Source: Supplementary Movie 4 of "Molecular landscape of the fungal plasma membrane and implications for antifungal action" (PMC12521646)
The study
The authors examine how proteins are organised in the plasma membrane of the yeast Candida glabrata, and what caspofungin does to that membrane. Caspofungin is an echinocandin antifungal that targets the membrane enzyme β-(1,3)-glucan synthase.

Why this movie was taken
It is part of the micropipette aspiration measurements of membrane tension. Wild-type cells had their walls digested away to give round spheroplasts (about 5-6 µm across), kept in a sorbitol buffer and treated with 1 µg/ml caspofungin for 15 min before aspiration. A glass micropipette (opening about 1.5-2 µm by the methods) is brought to a spheroplast and suction is raised stepwise, every 20-30 s. Cell radius, pipette radius and aspirated length are tracked to calculate tension. Single-panel transmitted light, 60X objective, no fluorescent marker. Supplementary Movie 3 is the untreated counterpart. No clock or scale bar is printed; the frame interval is not given.

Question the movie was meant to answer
How does the membrane of a caspofungin-treated spheroplast respond to increasing suction?

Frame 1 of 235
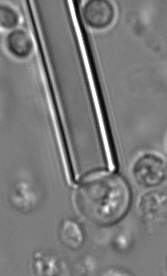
The system is a *Candida glabrata* spheroplast, a yeast cell stripped of the wall that normally bears its turgor. Sorbitol outside now balances the cytoplasm osmotically, so the plasma membrane and the cortex beneath it must carry the mechanical load. Caspofungin targets β-(1,3)-glucan synthase, a large enzyme embedded in that membrane; with the wall digested, the experiment asks whether the drug changes the mechanics of the membrane itself. Suction pulls membrane into the pipette, and the aspirated length at each pressure, with the cell and pipette radii, gives the tension. A bilayer stretches only a few percent before it ruptures, so a long tongue would need spare area, for instance from folds or eisosome furrows, or a loss of cell volume.

The spheroplast is already held and sealed across the pipette mouth, where its membrane bulges inward as a shallow cap, well short of a hemisphere; the lumen beyond is empty. The rest of the cell is round and smooth-edged, with refractile granules and a paler rounded compartment, probably a vacuole, so it appears intact and under low load. The mouth spans roughly 60% of the cell's diameter. Several neighbours look shrunken or granular, perhaps damaged by digestion or drug, which this frame cannot separate.

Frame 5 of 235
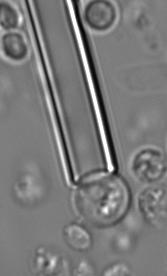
The spheroplast holds a steady shape, so its membrane appears to be in mechanical balance with the suction applied at this point. The cap inside the pipette mouth neither advances nor retreats, and the outer part of the cell keeps its round outline and diameter. If the membrane were creeping, the cell leaking volume or a reserve of folds opening, the cap should deepen; none of this is visible over these few frames, though slow flow could be missed in so short a stretch.

The granules also keep their places beside the pale compartment, which suggests that the contents are not streaming toward the pipette. Unheld neighbours drift and the small oval one turns in the bath, while the aspirated cell stays put, consistent with a firm seal. This is a baseline, and does not yet show any effect of caspofungin.

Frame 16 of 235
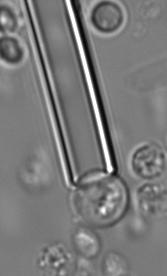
The spheroplast yields by a small, discrete step: its membrane cap keeps its first height until late in this stretch, then rises by about a quarter within one frame and stays there. The advance stands clear of the pipette's own wavering, so reseating on the glass is an unlikely explanation. A rise in suction is the probable cause, though the pressure is not shown. Such a prompt response that stops at once is what an elastic surface does when it bulges to balance a new load; slack being taken up could look alike. The cap is still shallow, about 0.4 pipette radii tall, and the body shows no clear loss of size, so there is no sign of rupture or of a large reserve of membrane being drawn in.

The bright granules in the held cell keep their arrangement, so its cytoplasm is probably not flowing toward the mouth. In the granular neighbour beside it, the internal pattern keeps changing, through tumbling of the whole cell or loose granules jostling inside; these frames do not separate the two.

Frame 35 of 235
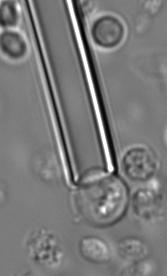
The spheroplast takes a second small step and then balances the suction again. Its membrane cap holds almost level for some fifteen frames, creeping only slightly, rises within about two frames at frames 30-31, and then stays at roughly half a pipette radius. A step, a hold and another step of similar size suggest that suction is being raised in stages, although the pressure is not shown. Each hold with little or no further advance argues against runaway flow of membrane or a progressive loss of volume. The cap remains short of a hemisphere, so it can still meet more suction simply by curving more tightly, and this gives no measure of stiffness or of a caspofungin effect.

The bright granules of the held cell stay clustered beside the pale compartment, so its contents are probably confined by crowded cytoplasm and organelles. In the granular cell below it, the particles keep changing their arrangement, perhaps by Brownian motion in a more fluid, damaged interior, though tumbling remains possible. Free neighbours continue to drift around the anchored cell.

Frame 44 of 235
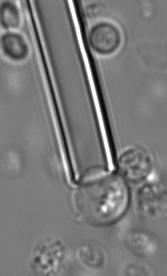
The spheroplast did not visibly change: its membrane and cortex balance the suction, and the cap keeps one height, about half a pipette radius, from start to end. The step taken just before therefore settled fully, with no creep that can be resolved. That is the behaviour of a surface whose tension and curvature have met the load, rather than of a membrane flowing under it; it also fits suction being held constant here, though the pressure is not displayed. The body keeps its diameter and its granules stay clustered, so the membrane has not visibly lost its hold on the contents.

A granular neighbour drifts up against the rim and the held cell's shoulder, while the one below it moves away and other loose cells wander. This lack of converging motion gives no sign of a strong leak into the mouth, consistent with the membrane still sealing it. The touching neighbour does not visibly dent the held cell.

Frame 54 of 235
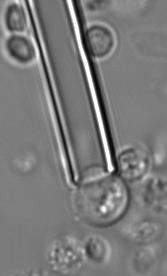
The spheroplast yields again, by the largest step so far: its membrane cap holds level until about frame 50, then rises by roughly a quarter over the next two to three frames, to about 0.65 pipette radii. A further rise in suction is the probable cause, though the pressure is not shown. The advance slows quickly, as expected when a more tightly curved cap and higher tension in the membrane and cortex meet the new load. The body keeps its diameter, and so little extra surface is needed for a partial cap that slack or slight stretch could supply it; no sizeable membrane reserve has to be invoked.

The bright granules keep their places beside the pale compartment, so the interior still behaves as a confined, crowded cytoplasm. The granular neighbour stays against the rim while its internal pattern changes; it probably adheres weakly to the glass or the held cell, with rotation or moving granules altering its appearance. Other loose cells drift and turn without converging on the mouth, again giving no sign of a large leak.

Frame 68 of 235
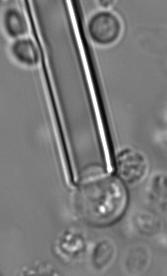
The spheroplast creeps slowly and then steps again: its membrane cap gains about a tenth of its height gradually through most of this interval, and in the last frame begins a faster rise. The slow part shows that the surface is not purely elastic. After each load its membrane, cortex or cytoplasm keeps yielding a little, as a viscoelastic shell does, unless suction itself was drifting upward. The new rise, following earlier ones at spacings of about 15-20 frames, fits stepwise loading, although no pressure is displayed.

A partial cap can resist more suction simply by bulging. As its radius of curvature falls toward that of the pipette, the same tension balances a larger pressure difference. Such small advances therefore need little extra membrane and do not yet reveal membrane softening or a caspofungin effect. The cap still falls short of a hemisphere, and the body shows no measurable shrinkage.

The granules remain clustered beside the pale compartment, and the granular neighbour stays against the rim as its interior rearranges. Nothing suggests rupture or a substantial leak.

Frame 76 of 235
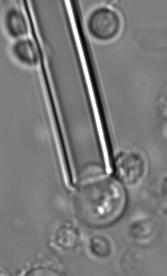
The spheroplast completes the step that had just begun and then keeps yielding slowly. Its membrane cap rises quickly over the first two frames and then creeps, with no true plateau, to about 0.9 pipette radii, still just short of a hemisphere. A fast advance followed by a slow one fits a viscoelastic surface: the membrane and cortex respond at once, and cortical rearrangement, crowded cytoplasm or friction on the glass lets the rest follow later. Without a pressure readout, a slow rise in suction could look the same, and this gives no measure of a caspofungin effect. The body keeps its diameter within what can be measured.

The bright granules stay clustered, though those nearest the mouth have drawn into a chain along the cell edge, and the contrast around the pale compartment changes slightly, probably from small organelle movements or a slight focus change. The faint rounded outline that appears in the lumen far up the pipette, beside an attached cell, is probably that cell refracted through the glass, not membrane torn from the spheroplast, whose cap is intact. The oval neighbour below looks rounder, consistent with tumbling end-on.

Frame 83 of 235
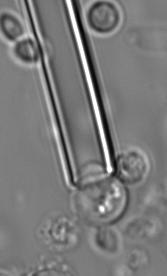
The spheroplast yields by a very small step and then carries the load. Its membrane cap rises slightly at the start of this stretch, to just under one pipette radius, and then stays level. The small rise could be another increment of suction, or the end of the preceding creep. The cap is now close to a hemisphere, the body shows no measurable shrinkage, and the granules stay clustered. The membrane and its cortex therefore still set the balance, with no sign of failure.

The pale line along the flank beneath the far side of the mouth has bordered this cell since the first frame, so it is probably its own out-of-focus edge and not a bleb of membrane detached from the cortex. It looks fainter and then clearer here because an unfocused object drifts across that flank.

The oval neighbour moves up against the underside of the held cell. The granular cell beside it loses its compact outline as its particles look more scattered, which suggests a disintegrating spheroplast, or one tumbling out of focus.

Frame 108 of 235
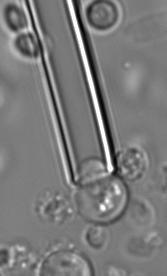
The spheroplast is now yielding more clearly to the suction: its membrane cap stays level until about frame 98, steps up over roughly three frames, then creeps on to about the height of a hemisphere or slightly beyond. The advance exceeds the shift of the pipette, so reseating does not explain it. A higher pressure step is the likely cause, with the later creep reflecting a viscous part of the response or a slow rise in load.

At a hemisphere the cap's radius equals that of the pipette, so further bulging can no longer help it resist. Extra pressure must then be met by higher tension, or the membrane will extend as a tongue. The outer body's radius is now a few percent smaller, about what is needed to fill the cap at constant volume. On that reading the surface has gained roughly 3% in area, which slack, folds or slight stretch could supply.

The bright granules stay clustered, but the pale compartment looks smaller and sits closer to the mouth, so the contents nearest the cap are probably being drawn toward it. The pale line on the flank has not grown, which again argues against a bleb. The neighbour below again looks round, consistent with tumbling.

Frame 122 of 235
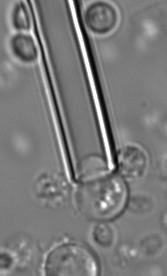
The spheroplast keeps its grip but continues to yield slightly: the membrane cap creeps, with a small extra advance around frame 117, and then slows. The aspirated part is now about 1.2 pipette radii long, so it has passed a hemisphere and begun to lie along the glass. From here the curvature of the cap cannot rise further, and any added suction has to be carried by tension in the membrane and cortex. The small size of the advance shows that this tension still rises enough to meet the load. A modest pressure increment or slow viscous yielding could each explain it, and the pressure remains unseen. The outer body stays a few percent smaller than at the start.

The bright granules stay clustered, while the pale compartment has shrunk to a small patch against the mouth, probably squeezed or shifted toward the cap, although a focus change may contribute. The faint outline far up the lumen fades as the attached cell turns and moves outward from the glass, supporting the earlier view that it was that cell's refracted image. The granular neighbour keeps rearranging without visibly loading the held cell.

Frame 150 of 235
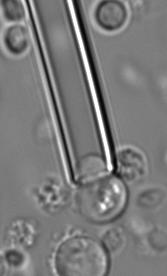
The spheroplast resists the suction but creeps. Its membrane cap advances steadily throughout, by about 6% of the aspirated length in all, with no abrupt jump, to about 1.3 pipette radii. A slow, even advance with no sudden steps is what a viscoelastic surface does under a constant load: the membrane and cortex carry the tension while folds, cortical links or crowded cytoplasm yield gradually. A very slow rise in suction would look similar. The cap is past a hemisphere, where a membrane with a large, easily released reserve should begin to run up the pipette once its tension is exceeded; this one does not, though the load may not have risen. The body shows no measurable shrinkage over this stretch.

The bright granules shift slightly toward the mouth but stay clustered outside the cap. A faint, unfocused patch appears far up the lumen, probably a cell or debris drifting above or below the glass; the intact cap argues against spilled contents. The small round neighbour drifts from the held cell toward the large spheroplast below.

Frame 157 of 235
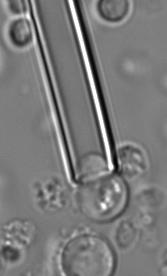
The spheroplast continues the same slow creep, gaining so little in this short stretch that it nearly disappears into frame-to-frame jitter. Its cap and body also shift slightly up the pipette together, by about as much as the rim wavers, and that part is reseating. The aspirated part stays about 1.3 pipette radii long and the body keeps its diameter. The membrane and cortex therefore still bear the load without visible volume loss. The pressure is not shown, so this gives no separate caspofungin effect.

The granules stay clustered outside the cap, with only a small pale patch left of the rounded compartment near the mouth. The faint patch in the lumen fades as nearby free cells drift in the same general direction, supporting an out-of-focus object outside the glass. The small neighbour separates from the large spheroplast and now looks oval, consistent with tumbling and only brief, weak contact.

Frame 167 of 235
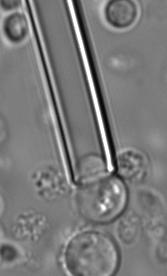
The spheroplast keeps creeping into the pipette under load: relative to the rim its membrane cap advances by another 3% or so of the aspirated length, without a step, while the body keeps its diameter. The whole cell and pipette shift slightly outward together, and that movement hides the advance by eye. The steady, slow yielding now continues across several stretches, so the membrane and cortex are not holding purely elastically at this tension; they flow a little, or the suction is rising very slowly. With the pressure unseen, the two cannot be told apart.

The bright granules stay clustered, while the flank opposite them becomes harder to trace, probably through a small focus change, since the cap shows no loss of tension or collapse.

The small oval neighbour loses its crisp outline early on and then looks granular. Tumbling or a shift out of focus could explain this, though damage to an already fragile spheroplast cannot be excluded. The large spheroplast drifts closer to the held cell without visibly deforming it.

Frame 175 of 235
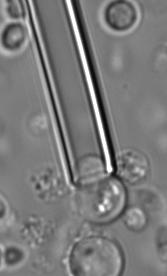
The spheroplast did not visibly change in this short stretch: its membrane and cortex balance the suction with the aspirated part about 1.4 pipette radii long, slightly longer than a hemisphere, and any creep is within frame-to-frame jitter. The slow advance of the preceding stretches has therefore slowed or paused, as expected when the surface gradually approaches a balance with its load. The body keeps its diameter and its granules stay clustered outside the cap. Without the pressure, this cannot be assigned to caspofungin.

The small neighbour at the held cell's underside regains a compact, rounded outline within a few frames and keeps it, so its earlier granular look was probably tumbling or defocus, not damage. The granular cell against the rim now shows bright particles beside dark ones inside a clear round boundary. Its envelope therefore appears still to enclose them, and rotation or particle motion could both explain the change. The large spheroplast drifts slightly away, again showing no firm adhesion to the held cell.

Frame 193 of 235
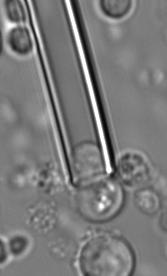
The spheroplast has now clearly yielded: after holding at first, its membrane cap jumps up the pipette within two frames, at 179-180, and then goes on creeping at a slowing rate to the end of the stretch. The aspirated part grows from about 1.4 to 1.9 pipette radii in the jump and to about 2.2 by the end, a tongue with straight sides and a rounded tip. A higher suction step is the likely cause, though a sudden release of membrane from the cortex under constant load is possible.

The outer body's radius falls by about 5%, as expected if cytoplasm moves into the tongue. At constant volume, the stretch needs roughly 5% more surface, and the shape as a whole about 10% more than at the start, which is beyond what a bare bilayer tolerates (2-4%, PMC8564416). Folds or eisosome furrows probably helped; in fission yeast, full eisosome disassembly is estimated to free about 5% (PMC9045820). A small water loss would reduce the need. The decelerating creep shows that the membrane and cortex still resist runaway flow, so this is not failure.

The bright granules move a little toward the mouth but stay in the body, while the tongue fills with finely mottled cytoplasm. The small neighbour loses its compact outline, then regains it, again fitting tumbling or defocus.

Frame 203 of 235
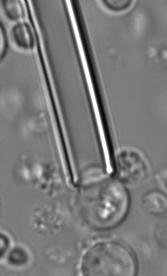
The spheroplast abruptly pulls its tongue back: the aspirated part is still creeping forward at first, then, between frames 198 and 200, drops from about 2.3 to 1 pipette radius, and keeps shortening more slowly to about 0.75. A fall in suction is the most likely trigger, though a leak at the seal could also unload it. Tension in the membrane and cortex would then draw the cell back toward a sphere, quickly at first and then against viscous drag.

The outer body is pushed out from the mouth as contents return from the tongue, a little farther than where it started, so it is briefly elongated along the pipette and has not yet rounded. This reversibility suggests that much of the yield was elastic or reclaimable, and weakens the idea that a lasting release of membrane from the cortex caused it. The remaining cap may reflect residual suction, adhesion to the glass or incomplete recovery.

A lysed cell should lose contrast and spill its granules; here they stay clustered and the outline can be followed over most of the cell, so rupture is unlikely. The pale rounded compartment reappears just below the mouth, which supports the view that suction had been holding it against or within the cap. Recoil alone does not identify a caspofungin effect.

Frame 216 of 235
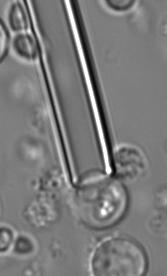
The spheroplast finishes its recoil slowly: after the abrupt collapse of the tongue, its membrane cap loses roughly another third of its height, mostly in the first few frames, then settles as a shallow dome slightly taller than at the start of the movie. A fast return followed by a slow one that decays over about five frames fits viscoelastic relaxation, with the membrane and cortex pulling back quickly while crowded cytoplasm or friction against the glass delays the rest. A further fall in suction could look the same.

The outer body, briefly elongated away from the mouth, draws back toward the rim and broadens to about its original radius as it rounds up. It stays seated, so weak residual suction or adhesion probably still holds it. The near return to the early shape argues against large irreversible membrane uptake, though small losses of area or volume would go unnoticed.

The granules remain clustered, and the pale rounded compartment below the mouth persists, consistent with an intact vacuole. The faint patch appearing in the lumen is probably an out-of-focus object, since the cap remains continuous.

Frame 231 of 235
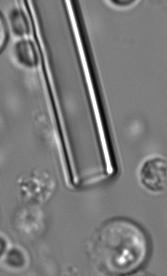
The spheroplast lets go of the pipette and its aspirated cap springs back into a round body. It holds the shallow cap until frame 220, is wholly outside the mouth one frame later, then moves off more slowly. Suction was probably released or slightly reversed. An outward push would explain the fast exit, and the granular neighbour also leaves the rim a frame or two later, though contact or drift could contribute. The clean detachment, with no visible tether or fragment in the mouth, argues against strong adhesion to the glass and favours residual suction as what maintained the last cap.

Its side facing the mouth looks flattened just after release, then rounds within a frame or two, as expected when membrane and cortical tension restore a sphere. As it leaves, it runs into the large spheroplast with the beaded fringe and travels on in contact with it, and neither cell visibly dents or bursts. The granules stay clustered beside the pale compartment, so the cell appears to have survived loading unruptured; the thicker edge probably reflects defocus. Fine granular material along its flank travels with it, so this is probably attached rather than merely drifting alongside. The reversible deformation still does not isolate caspofungin's effect.

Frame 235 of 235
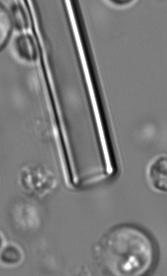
The freed spheroplast keeps its round shape as it drifts slowly away from the pipette, so its membrane and cortex appear to have recovered from the earlier load. In the part still in view, no dimple or tongue marks the side that was aspirated. The bright granules stay clustered beside the paler compartment, with no visible spill. This supports survival without gross rupture, although a small leak or loss of membrane area would go unseen.

The fine granular material along its flank again travels with the cell, strengthening the case that it is attached debris or a ghost; small surface blebs remain possible. The granular neighbour also moves farther from the mouth, but other cells drift in mixed directions, so any outward flow is now probably weak.

Overall, this caspofungin-treated surface resisted, yielded in a series of steps with slow creep between them, and recovered. Attributing any part of that to the drug requires the pressures and untreated cells.

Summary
A spheroplast without its wall relies on its plasma membrane and cortex to oppose suction, while sorbitol keeps it osmotically balanced. No clock is printed, so times are frame numbers. The membrane cap advanced as a staircase: small steps at about frames 15, 30, 51, 68-70 and 99-101, with lesser ones near 77 and 117. Between steps it held level (1-14, 33-49, 78-98) or crept (54-67, 70-76). It rose from about 0.3 pipette radii to a hemisphere by about frame 100, the geometry beyond which bulging no longer helps it resist, and then crept from about 1.2 to 1.4 radii over frames 120-178. At frames 179-180 it jumped to a tongue of about 1.9 radii, which crept on to about 2.3 by frame 198, while the outer body's radius fell by about a tenth from its starting value. It recoiled within two frames (198-200) and relaxed over the next dozen or so to a shallow dome. The cell left the mouth between frames 220 and 221, ran into a large neighbour and was round afterward. No rupture was visible.

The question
The movie answers this partly. The treated spheroplast's membrane responded to probable pressure steps with quick, limited advances followed by holding or slow creep, then a large jump once past a hemisphere, and the deformation largely reversed (198-216). This fits a tense viscoelastic surface with limited recruitable area. The pressures are not shown, so I infer the steps and cannot calculate tension. The untreated cell in Supplementary Movie 3 behaved similarly in kind: it also stepped, crept, retracted and left the pipette. It went further, to roughly 3.5 pipette radii, and its retraction was slower and less complete before it left. That may reflect higher suction, different timing or cell variation. One cell per condition, without pressures, cannot show whether caspofungin raised, lowered or left tension unchanged.

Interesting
First, the tongue largely retracted. Rough geometry at constant volume suggests about 10% more surface than at the start, about half of it during and after the jump at 179-180. Bare lipid membranes rupture at about 2-4% strain (PMC8564416). In fission yeast, complete eisosome disassembly is estimated to release about 5% of the surface (PMC9045820), so furrows alone might not suffice; other folds or water loss may contribute. Confidence is low to moderate. Imaging a tagged eisosome protein and cell volume during aspiration, with an eisosome mutant, would test this.

Second, the bright granules moved somewhat toward the mouth but never entered the tongue, which filled with mottled cytoplasm, while the pale compartment shrank toward the mouth and reappeared after recoil. Organelle packing or cytoskeletal anchoring could restrain the granules; so could distance from the mouth. The granule observation is firm; the compartment's shift could partly be focus. Vacuole and lipid-droplet dyes, particle tracking and actin disruption would help.

Third, fine granular material travelled with the freed cell (frames 221-235), and a large neighbour also carries a beaded fringe (122, 175). It could be wall remnants, membrane blebs or debris. Attachment is likely, identity unknown. Wall and membrane dyes in treated and untreated spheroplasts would distinguish these.

